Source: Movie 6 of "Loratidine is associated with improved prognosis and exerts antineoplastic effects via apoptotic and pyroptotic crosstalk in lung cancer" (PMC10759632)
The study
The authors relate use of the antihistamine loratadine to outcome in lung cancer patients, then test what the drug does to cultured lung cancer cells and to tumours in mice.

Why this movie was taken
It belongs to a set of live-imaged scratch wound assays on three lung cancer lines, used as a test of cell migration and cell status. By file order, this is the second of two movies of HCC827, a human lung adenocarcinoma line. The pair presumably compares control with loratadine (the section concerns moderate doses, about IC50); the second is probably the treated one, but neither the caption nor the frames say so. Single grey transmitted-light view, no fluorescent marker. A cell-free strip runs vertically between two cell sheets. The printed clock runs from 0:00:00 to 20:00:16, read as about 20 h; frames seem to be about 1 h apart, and some are repeats. Scale bar 1000 µm.

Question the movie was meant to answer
Do the cells at the wound edges move into the gap, and does the state of the cells change over time?

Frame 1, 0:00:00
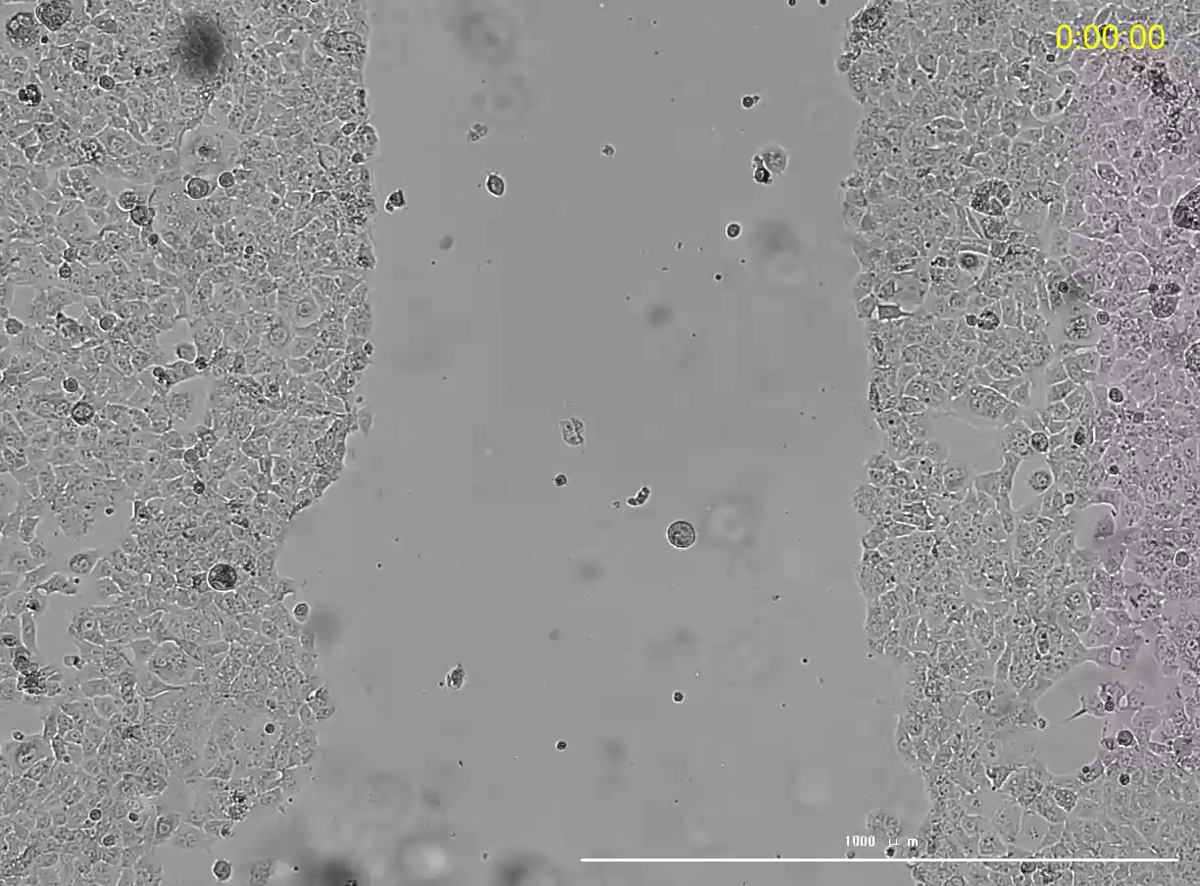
Two sheets of HCC827 lung adenocarcinoma cells face each other across a freshly cleared strip, and the wound response has not visibly begun. HCC827 is an epithelial line driven by mutant, constitutively active EGFR. In epithelial sheets generally, cell-cell junctions hold neighbours together, and losing neighbours on one side prompts edge cells to extend Rac- and actin-driven lamellipodia, grip the substrate through integrins and pull the followers along. Division can add cells, while death or loss of adhesion works against closure. The assay therefore tests motility and survival together, here probably under loratadine, though the frame cannot confirm that.

At time zero most cells are flat, polygonal and tightly packed, with distinct borders and visible nuclei, so the monolayer looks largely attached and intact. It has a few natural holes, some unusually large, spread cells, and scattered round cells that could be in mitosis, dying or loosely attached on top. The margins are abrupt, with compact, dark cells in places and no broad lamellipodia resolved; the left sheet steps back lower down, probably where the scratch removed more cells. The gap is roughly 0.8-1 mm wide, many cell diameters, and holds only isolated rounded cells and fragments, probably scratch leftovers.

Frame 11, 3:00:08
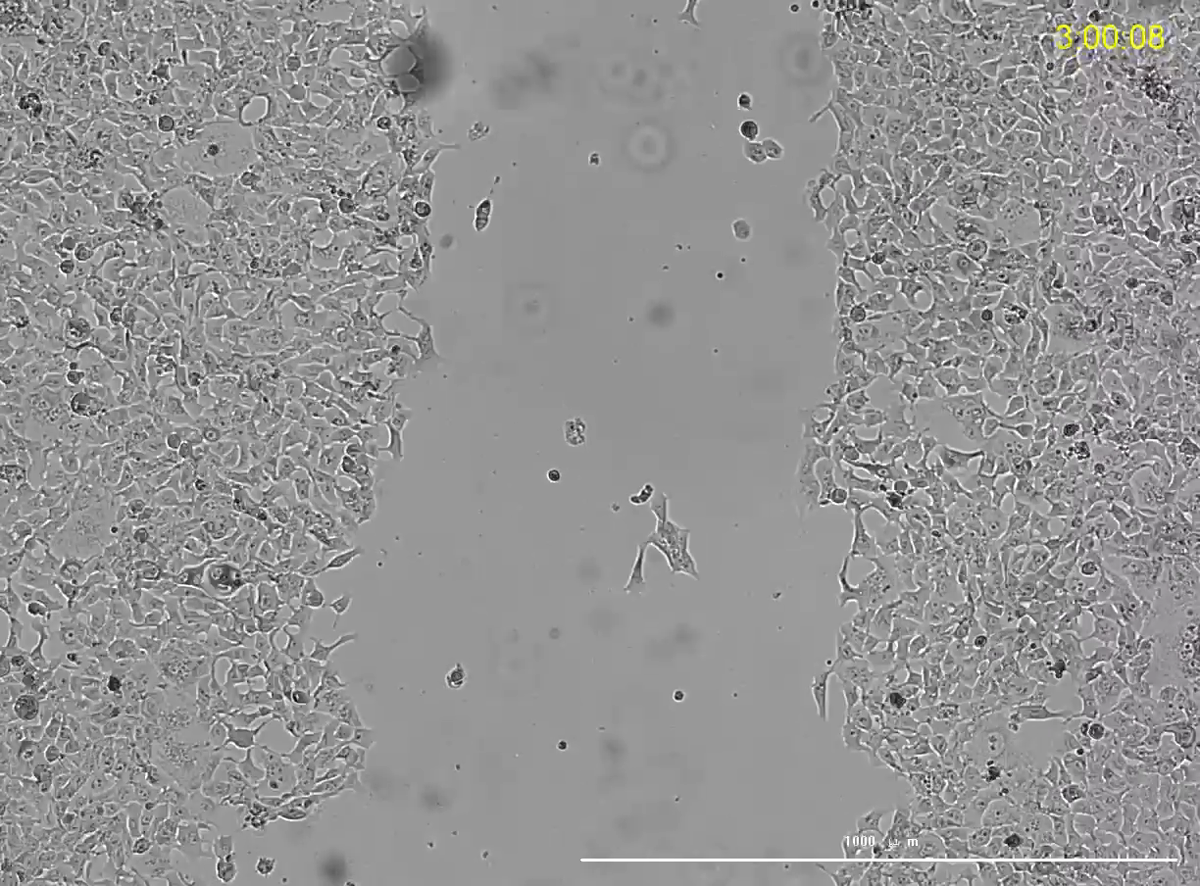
Both sheets have begun closing the wound, and their cells are changing from a compact epithelium to a looser, more motile state. The left margin has advanced about 80-90 µm and the right roughly 50 µm, fairly steadily, while attached debris in the gap stayed put, so this is real migration. Three hours is too short for division to explain much of it. Edge cells now extend pointed protrusions into the gap, probably through Rac-driven actin assembly and new integrin adhesions.

Deep in the sheets too, polygonal cells have become angular and elongated, with small spaces opening between them. This suggests weakened cell-cell adhesion or stronger contractile pull, which mutant EGFR signalling could favour; early drug-induced retraction is an alternative.

One large rounded body in the gap spread within an hour and then loosened into several star-shaped cells, so it was a viable clump rather than scratch debris. Most other rounded bodies have not spread.

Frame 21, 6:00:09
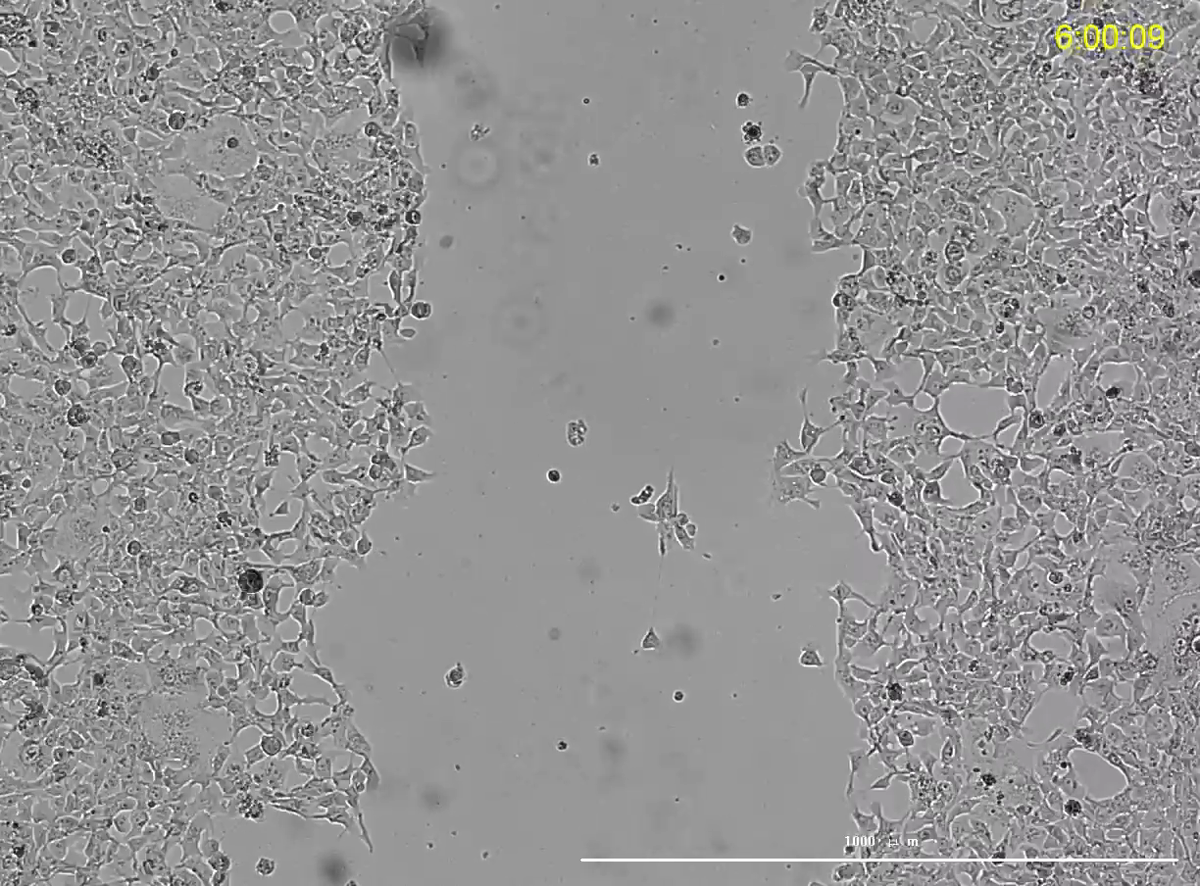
The wound response is faltering: both sheets are pulling apart internally faster than they are moving forward. Left-hand cells bulge roughly 70-90 µm farther near mid-height, and the right sheet gains up to about 50 µm in patches, near the top and at mid-height. Just below mid-height the right margin gives back about 40 µm. Elsewhere the edges stall or retract, as flat edge cells narrow, round up and leave thin strands.

Behind the fronts, holes have enlarged and multiplied, spanned by stretched cells. Because these openings grew without matching advance, the cells are probably contracting to cover less substrate, or being lost, rather than simply spreading into the wound. Actomyosin tension is probably exceeding junctional and integrin adhesion. That strengthens the earlier retraction alternative; EGFR-driven scattering remains possible.

In the gap, one cell from the star-shaped group crawled away, trailing a long tether, while its companions drew in, so single-cell motility persists. A dark rounded body near the right margin became knobbly, suggesting apoptotic blebbing. In the other HCC827 movie of this pair, both sheets keep advancing through 6 h without such holes, so tearing is not simply how this line heals; neither movie states its treatment.

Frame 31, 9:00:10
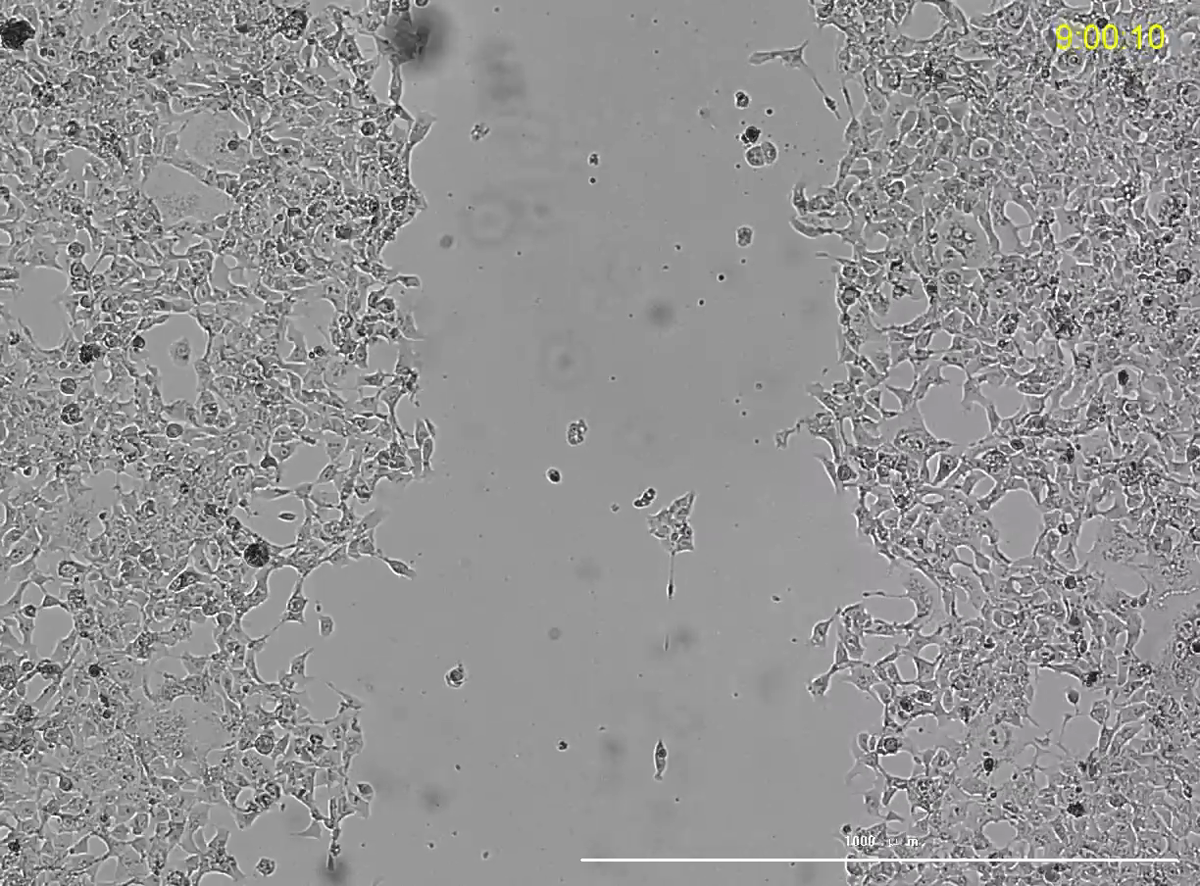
Migration has uncoupled from closure: individual cells still crawl well, but the sheets cannot turn that movement into a collective advance. Overall the gap is about as wide as three hours ago. The left sheet sends out a chain of spindle-shaped cells lower down, while the flat mid-height lobe on the right margin has fallen back about 80 µm to a few narrow cells. Just below the left-hand chain, marginal holes first formed beneath thin arcades of cells and then broke through into the wound, leaving cords and a detached cell. Probably contraction is overcoming junctions and matrix adhesion where few cells share the load.

The lone crawler covered roughly 200 µm, about 65 µm/h, picking up a loose rounded body at 8 h and carrying it along; its tether now appears to have broken. Its former companions have flattened into a cohesive patch, so spreading and cell-cell adhesion are not lost everywhere. That argues against uniform toxicity as the cause of the stall and suggests that failing coordination matters more. Local death contributes as well: the knobbly body near the right margin scattered small fragments by 7-8 h, which fits apoptosis. A drug effect remains unproven.

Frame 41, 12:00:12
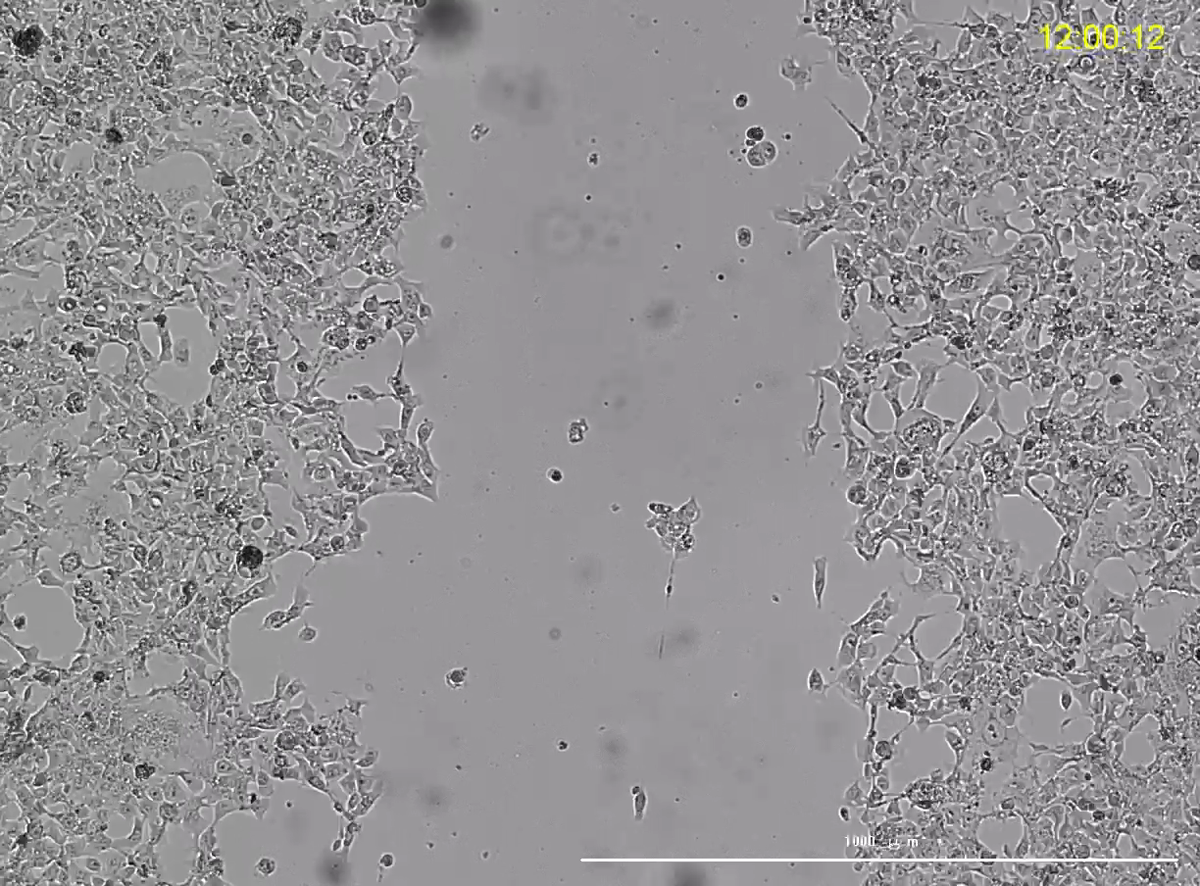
The stalemate continues, and the free cells that argued for intact motility are now making little progress. At mid-height the gap is still about 0.7 mm wide. The left sheet's chain of spindle cells has fallen back and the bay below it has deepened. On the right margin, cells spread a broad lobe within the first hour, which then shrank to a thin strand, so protrusions still form but do not hold. Two cells have parted from that margin lower down, so loss of cohesion continues.

The lone crawler, still carrying the rounded body, covered only about 80 µm, mostly early, then nearly stopped; the load may slow it. Its former companions contracted from a flat patch into a lumpy cluster. Part of that lumpiness is not their own rounding: within the first hour they drew in a dark two-part body that had lain beside them since the start. The contraction still weakens my case against general toxicity, and a shared adhesion or contractility defect now fits as well. Cells are not inert, however: several stretched across the large hole in the right sheet and subdivided it. Granular, rounded clusters in the sheets may be stressed or dying cells.

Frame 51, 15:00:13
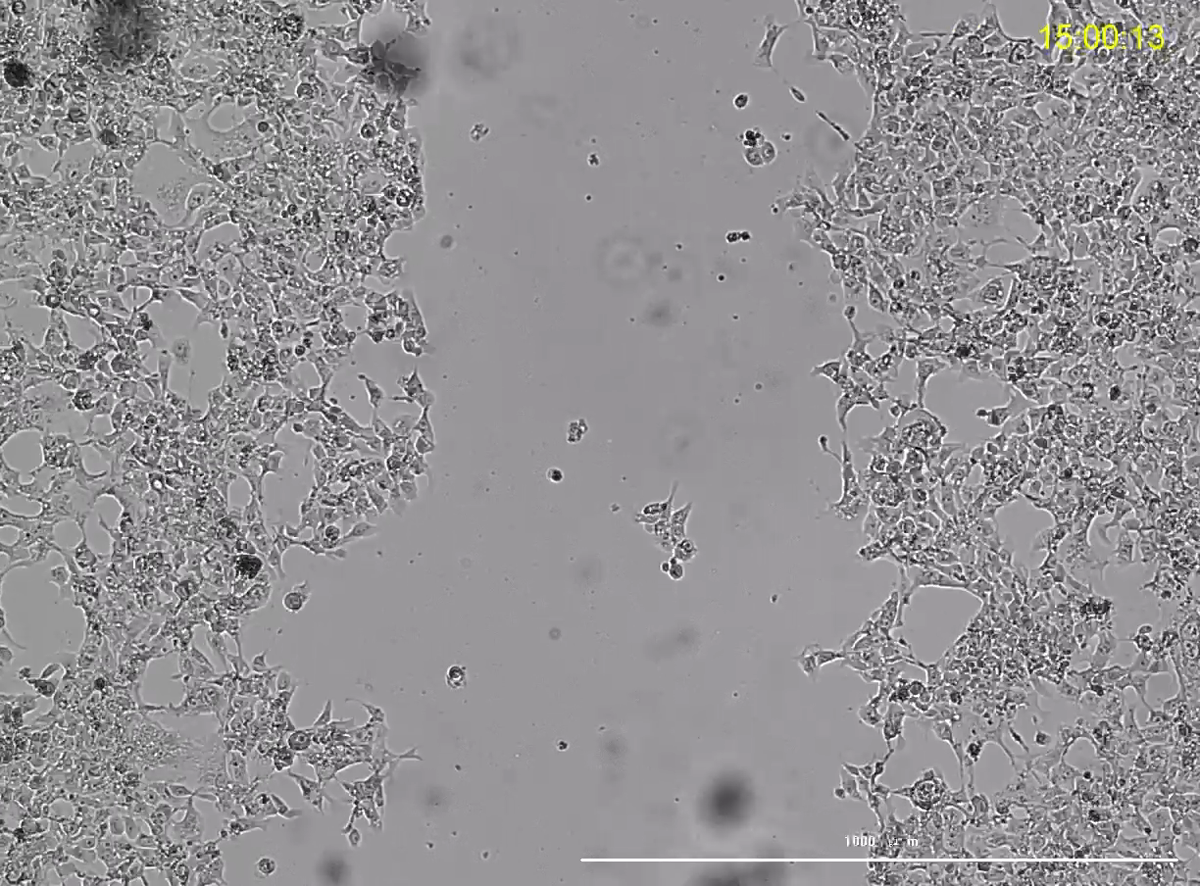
The sheets are still remodelling without closing the wound, as cells reach out and make contacts they often cannot sustain. The mid-height gap stays near 0.7 mm. In the right sheet, cells that had subdivided the large hole lose or withdraw bridges, mostly in the last hour, and a hole lower down, near the wound, clears and widens beside increasingly crowded, granular cells. Contraction into clumps, perhaps with some cell loss, explains this better than spreading into the gap. The granularity is general: bright refractile specks per area of cells rise by about a fifth in both sheets. A giant flat cell in the left sheet acquires a round hole in the last hour.

Cohesion is not simply collapsing: the two cells that had parted from the lower right margin are no longer free, and a protruding group there suggests at least one rejoined. Higher up, a thin spindle cell separates.

The lone crawler's pause did not last: it left the rounded body behind and moved about 75 µm in the next hour, then slowed and was lost at the edge of view. The central cluster drew its broken tether in to a rounded knob but still extends protrusions. One rounded body in the gap, which had briefly put out short processes at 6-7 h, split into dark pieces, consistent with apoptosis.

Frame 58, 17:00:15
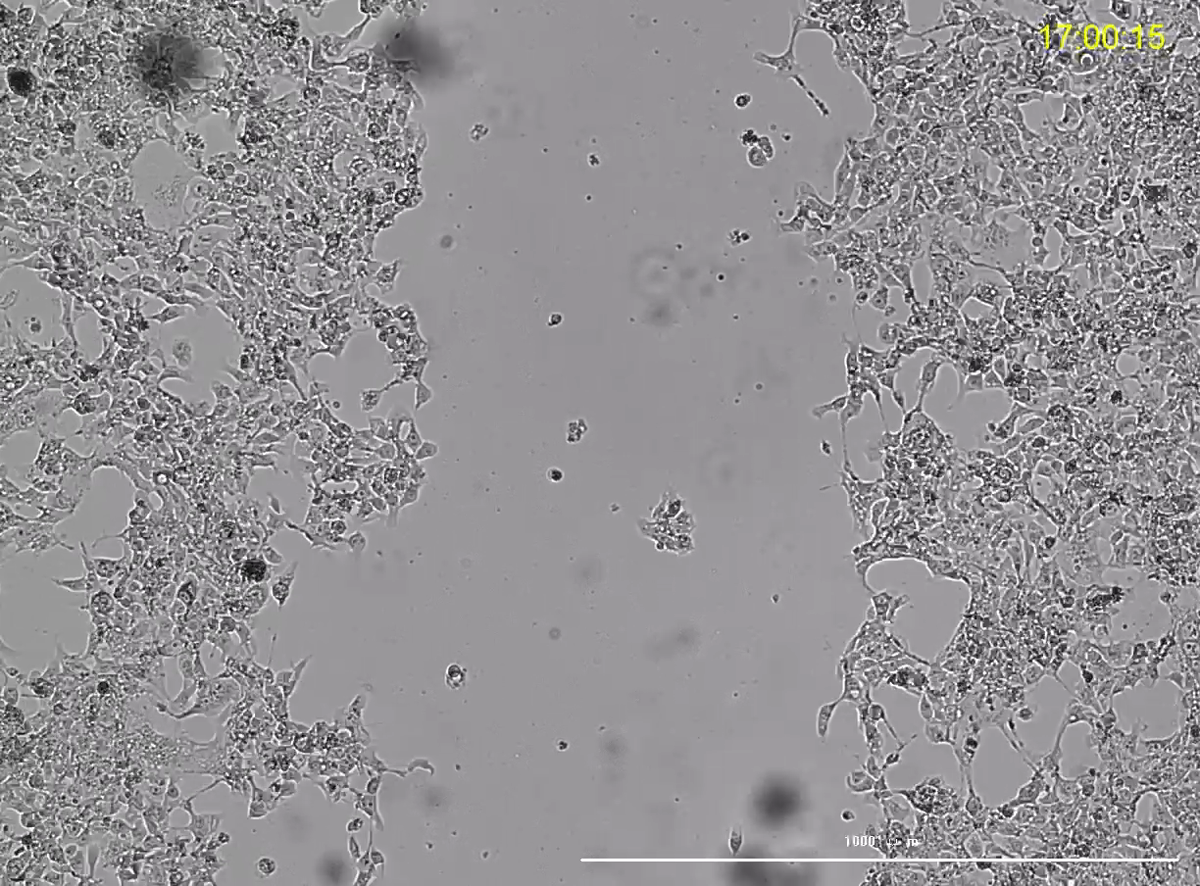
The sheets can still close small gaps locally, but contraction opens others just as fast, so the wound stays about 0.7 mm wide at mid-height. In the right sheet, a hole roughly 100 µm across, inland of the wound edge, narrows within the first hour and is filled by 17 h, probably by neighbours spreading and crawling in. That softens my 15 h claim about contacts. Here cells surround a short gap, so they can meet and join.

Toward the wound, the cleared hole beside the granular cells breaks open by 17 h. Its upper rim rounds back into a smooth, curved lip, as expected of a tensioned edge losing its anchor. Lower down, cells are stretched into thin struts around larger holes. In the left sheet, the holed giant cell gives way to an open space. Both sheets grow more granular still, which probably reflects vesicles or blebs in stressed cells.

High on the right margin, the separated spindle cell touches a cell reaching from the sheet. The central cluster withdraws its long protrusions and compacts, while cell-cell adhesion persists. Nearby, one of a pair of rounded cells shrinks and becomes lobed, probably starting to die. A lone spindle cell, perhaps the returning crawler, enters the gap from the edge of view, so free migration continues.

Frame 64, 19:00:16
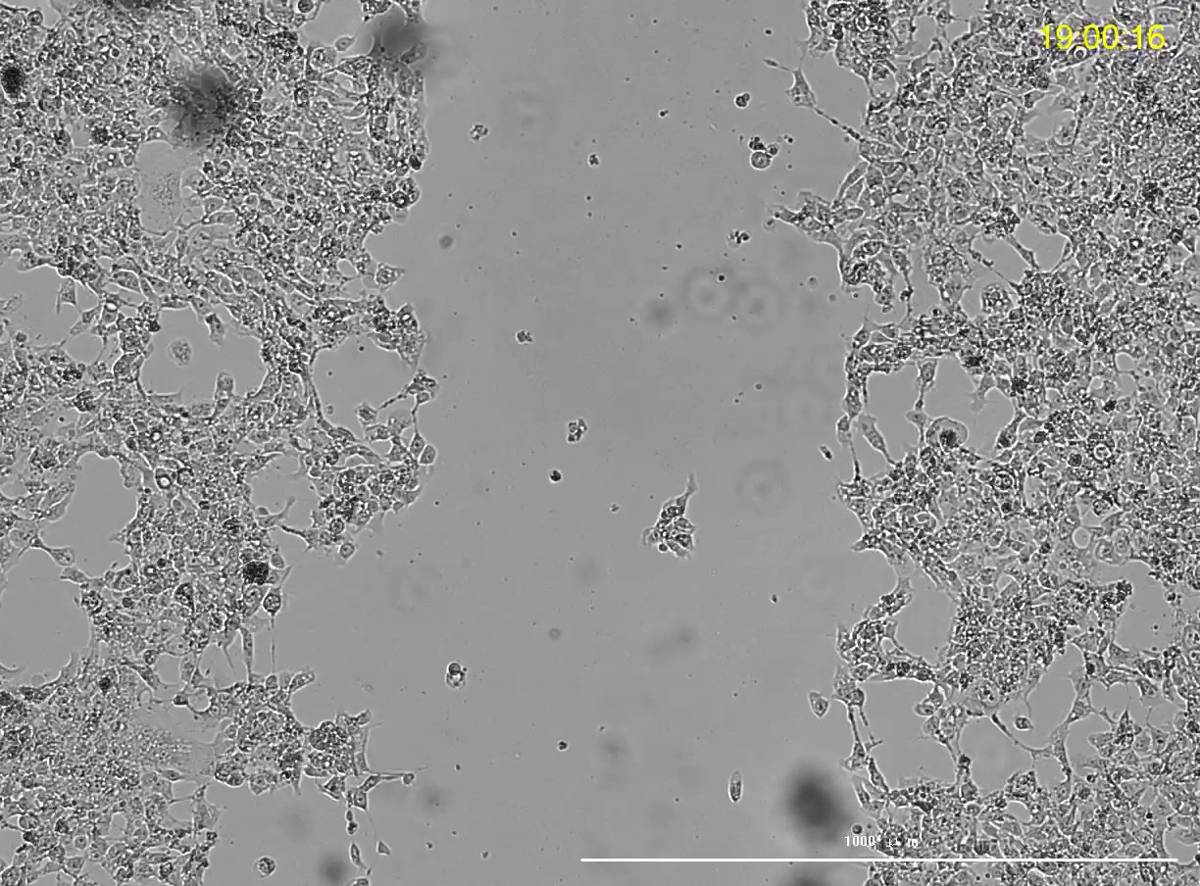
The sheets keep exchanging contacts within and along their margins, without a net advance, so the wound is still about 0.7 mm wide at mid-height. On the left margin, a chain of cells bridges the mouth of a bay by 18 h, enclosing a hole, but at 19 h its upper link is barely touching. Farther inland, a small gap fills within the first hour, and elongated cells pack into an aligned band beside larger holes that stay open. Aligned cells next to open holes suggest tension carried along the sheet, perhaps through actomyosin coupled across junctions.

On the right, the smooth lip is lost as cells crowd downward and narrow the hole beneath, while another hole enlarges just above them. Higher up, the spindle cell nearly gives up its upper contact and its long process reaches the sheet below.

Fates diverge in the gap. The lone spindle cell crawls about 90 µm along it in two hours. The lobed cell of the rounded pair breaks into a string of dark beads and then condenses, which fits apoptosis, while its partner stays round. The central cluster sends out a new, long pointed protrusion, mostly in the second hour. Its compaction at 17 h was therefore reversible, which favours fluctuating contractility over terminal toxicity in these cells, though not in all.

